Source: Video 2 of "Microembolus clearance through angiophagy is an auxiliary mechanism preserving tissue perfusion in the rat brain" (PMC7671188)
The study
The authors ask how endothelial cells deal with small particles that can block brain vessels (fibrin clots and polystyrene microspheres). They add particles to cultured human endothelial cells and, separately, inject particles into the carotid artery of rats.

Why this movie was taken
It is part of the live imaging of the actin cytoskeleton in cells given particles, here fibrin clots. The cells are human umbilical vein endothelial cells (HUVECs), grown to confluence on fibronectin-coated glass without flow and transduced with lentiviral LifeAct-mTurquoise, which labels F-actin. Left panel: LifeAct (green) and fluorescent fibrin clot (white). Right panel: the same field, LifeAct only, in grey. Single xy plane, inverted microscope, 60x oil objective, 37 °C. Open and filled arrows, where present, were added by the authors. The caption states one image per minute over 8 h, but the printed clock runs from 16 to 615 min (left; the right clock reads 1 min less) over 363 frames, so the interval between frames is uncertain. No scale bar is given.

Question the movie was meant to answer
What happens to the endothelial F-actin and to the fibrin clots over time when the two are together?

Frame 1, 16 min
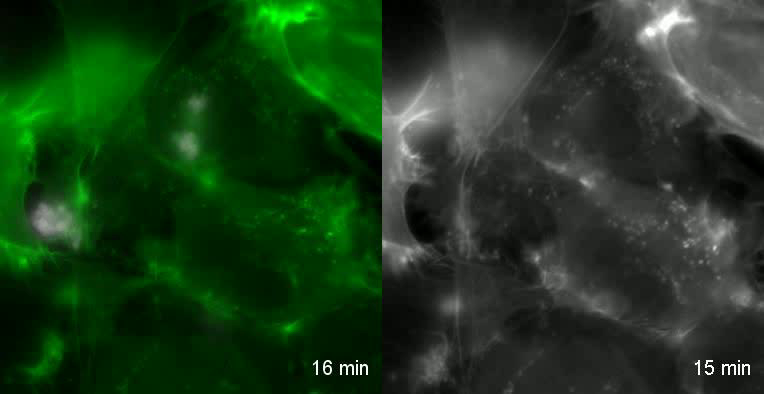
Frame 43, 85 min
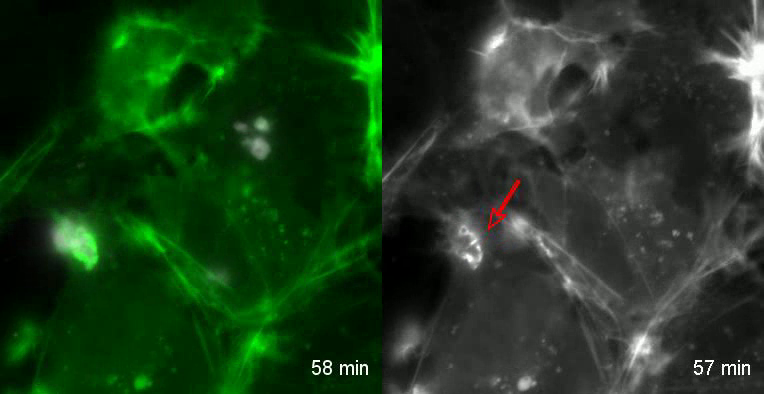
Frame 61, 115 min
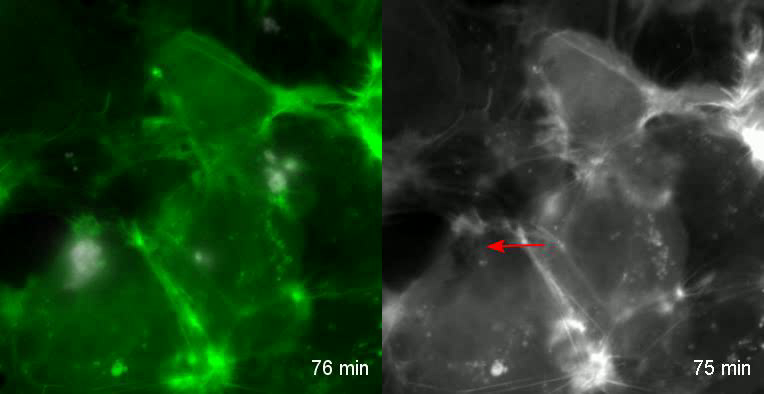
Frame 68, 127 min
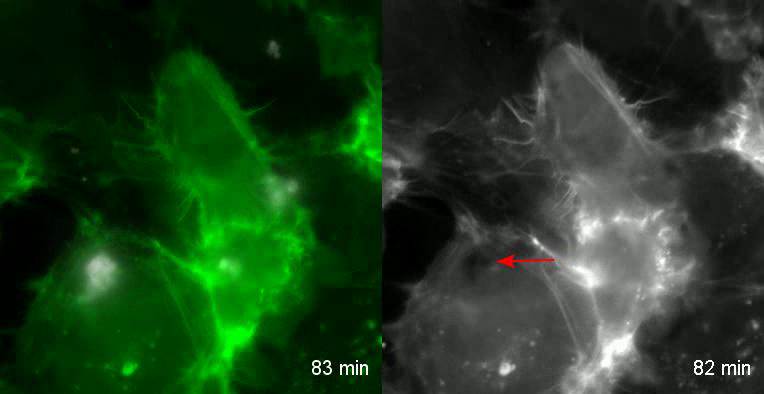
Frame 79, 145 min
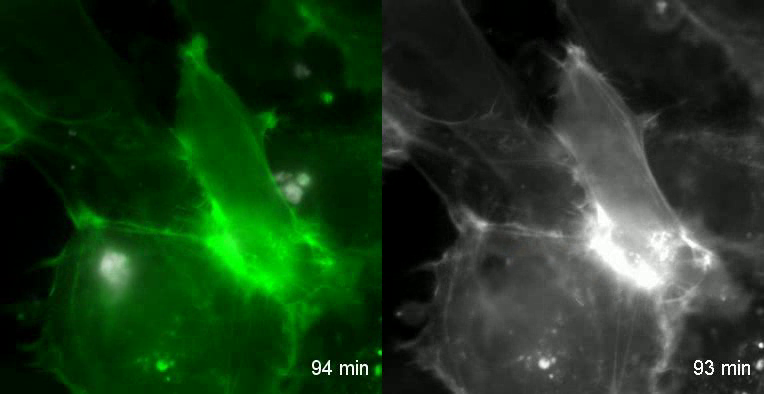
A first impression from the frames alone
Slow build-up, then collapse within minutes, of the F-actin coat on the large clot. Seen: LifeAct loops appear at the clot from about 27 min on the printed clock, brighten through 58 min and peak near 68 min. They are gone by 73 min, with most of the loss between 69 and 70 min. The clot stays and lies in an actin-poor patch. Established: phagocytes remove cup actin around closure. Inference: the tenfold asymmetry between building and loss suggests a switch, such as membrane sealing or loss of a phosphoinositide signal, rather than gradual turnover. If so, HUVECs without flow can run a phagocytosis-like cycle on fibrin. A failed cup or a released adhesion would also fit.

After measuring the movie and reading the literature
Actin coat on a clot collapses within minutes
In the one event filmed, a blood-vessel cell gradually covers a fibrin clot with a bright, flickering actin coat for about 40 minutes, loses nearly all of it within about three minutes, and then carries the clot inside its outline as a dark actin-poor imprint.

No test in this file can show whether the clot was sealed off: there is no membrane marker, no outside-only stain, no lipid probe and no z-stack, and only one clot was caught during uptake. What follows rests on that one event (1 of 1).

At first the clot lies at the rim of a gap in the monolayer, touched on one side. Actin loops appear there from about 27 min and spread over it. Mean LifeAct rises from about 18 to 171 at 68 min, falls from 156 to 67 between two frames at 69-70 min, and is below 10% of its excess by 71 min. All four quadrants drop by 54-63% in that same minute. The gain (10-90%) takes about 28 min, the loss at most three. The first reader's timing is right.

The drop is not bleaching, whole-field defocus, saturation or a splice. A small local shift in z is not excluded: clot texture and nearby LifeAct sharpness soften at and after the loss. Yet the clot stays bright, a dark hole remains, and the coat does not return when the clot sharpens again.

Afterwards the clot moves inward, beyond local drift, and ends as an imprint inside the lower cell. That favours uptake over a dropped adhesion. But the gap side of the clot is still dark at 70-73 min and fills only by about 79 min. Coat loss thus comes before visible lateral enclosure, which counts against reading it simply as closure.

The step from asymmetry to a 'switch rather than gradual turnover' is not supported. The rise is partly spreading coverage and single loops flicker from minute to minute. With such turnover, stopping assembly everywhere would clear the coat in minutes. Synchrony is what is seen; its cause is untested. The clot image narrows and widens around the loss, but its summed signal changes too, so squeezing is not claimed.

A second clot, already visible as an imprint, gained a ring for about four minutes and lost it, so coat loss need not mark first closure. Video 1 shows clots but no coat-forming uptake.

The authors marked both end states with arrows and wrote that uptake takes minutes without flow. They did not report the kinetics in the text and figures viewed. Rapid loss of LifeAct rings during internalisation is known elsewhere. What is left as new is the timing of one endothelial event, worth repeating over many clots.

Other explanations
1) Actin flash on an already enclosed clot, about 15%. For: a smaller clot with a dark imprint at 19-21 min gains a ring at ~22-25 min (mean 20, 53, 55, 62, 39, 22) and loses it, so coat loss need not mark first closure. Against for the large clot: coat starts on one side at the gap edge, and the gap side fills only later.
2) Coat or clot moves out of plane, about 12%. For: clot texture and nearby LifeAct sharpness fall at and after the loss; single plane. Against: clot and host-cell brightness hold, field sharpness holds, a dark hole rather than a bright halo remains, and the coat does not return when clot texture recovers to 7.2 at 90 min.
3) Released adhesion or failed cup, later re-covered by the cell, about 8%. For: gap side uncovered for several minutes after loss. Against: the clot is not dropped; it moves inward and is retained.
4) Elastic 'popping' of a squeezed clot, about 5% as the main account. For: intensity-weighted radius 15.0 (60-62 min), 13.8 (69), 14.7 (71). Against: summed red also changes, 109k, 88k, 103k, so rotation, focus or channel overlap may mimic it; the main inward move starts 2-3 min after the loss.
5) Bleaching, saturation, splice or clock artefact, <1%.

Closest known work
Nearest opened: PMC10399989. LifeAct rings at particle capture 'rapidly subsided as the particles were internalized', with repeated rings in 32% of events in Nir2/3-edited cells and 4% in controls; links PI(4,5)P2 depletion to actin disassembly at cups. Same: transient actin ring, rapid loss. Differs: receptor-mediated uptake in engineered non-endothelial cells. Left as new: timing of one event on a fibrin clot in endothelium.
PMC7671188 (opened): same movie; coat, imprint and 'within minutes', no kinetics.
PMC8585483 (opened): macrophages squeeze soft targets, sudden popping and recoil, occasional later F-actin shells; uptake ~3 min; different cell and target.
PMC4859537 (opened): HUVEC phagocytosis-like uptake of Listeria, cites fibrin angiophagy; no clot-coat kinetics in the passages read.
PMC7744523 (abstract only): F-actin leaves phagosomes before lysosome fusion.
Yam and Theriot 2004, recalled from memory, not openable: a lead only.

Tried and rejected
- Whole-field defocus, bleaching, saturation, panel offset and splice as the cause: rejected. Local z shift: not rejected.
- Enclosure test: came out against coat loss coinciding with visible lateral enclosure; the claim was narrowed.
- Synchrony by quadrant: supported. Drift test of the inward move: lower-cell patch moves ~3 px against 27 px in y; the registration is crude.
- Other clots: the small clot's brief ring is found, a positive control. Its later peaks come from a bright neighbour; the Video 1 peak at frame 44 is a neighbour's filament; the Video 1 small-clot track failed; the late main-movie clot was not interpreted.
- Clot compression and recoil: not claimed, summed clot signal is not conserved.

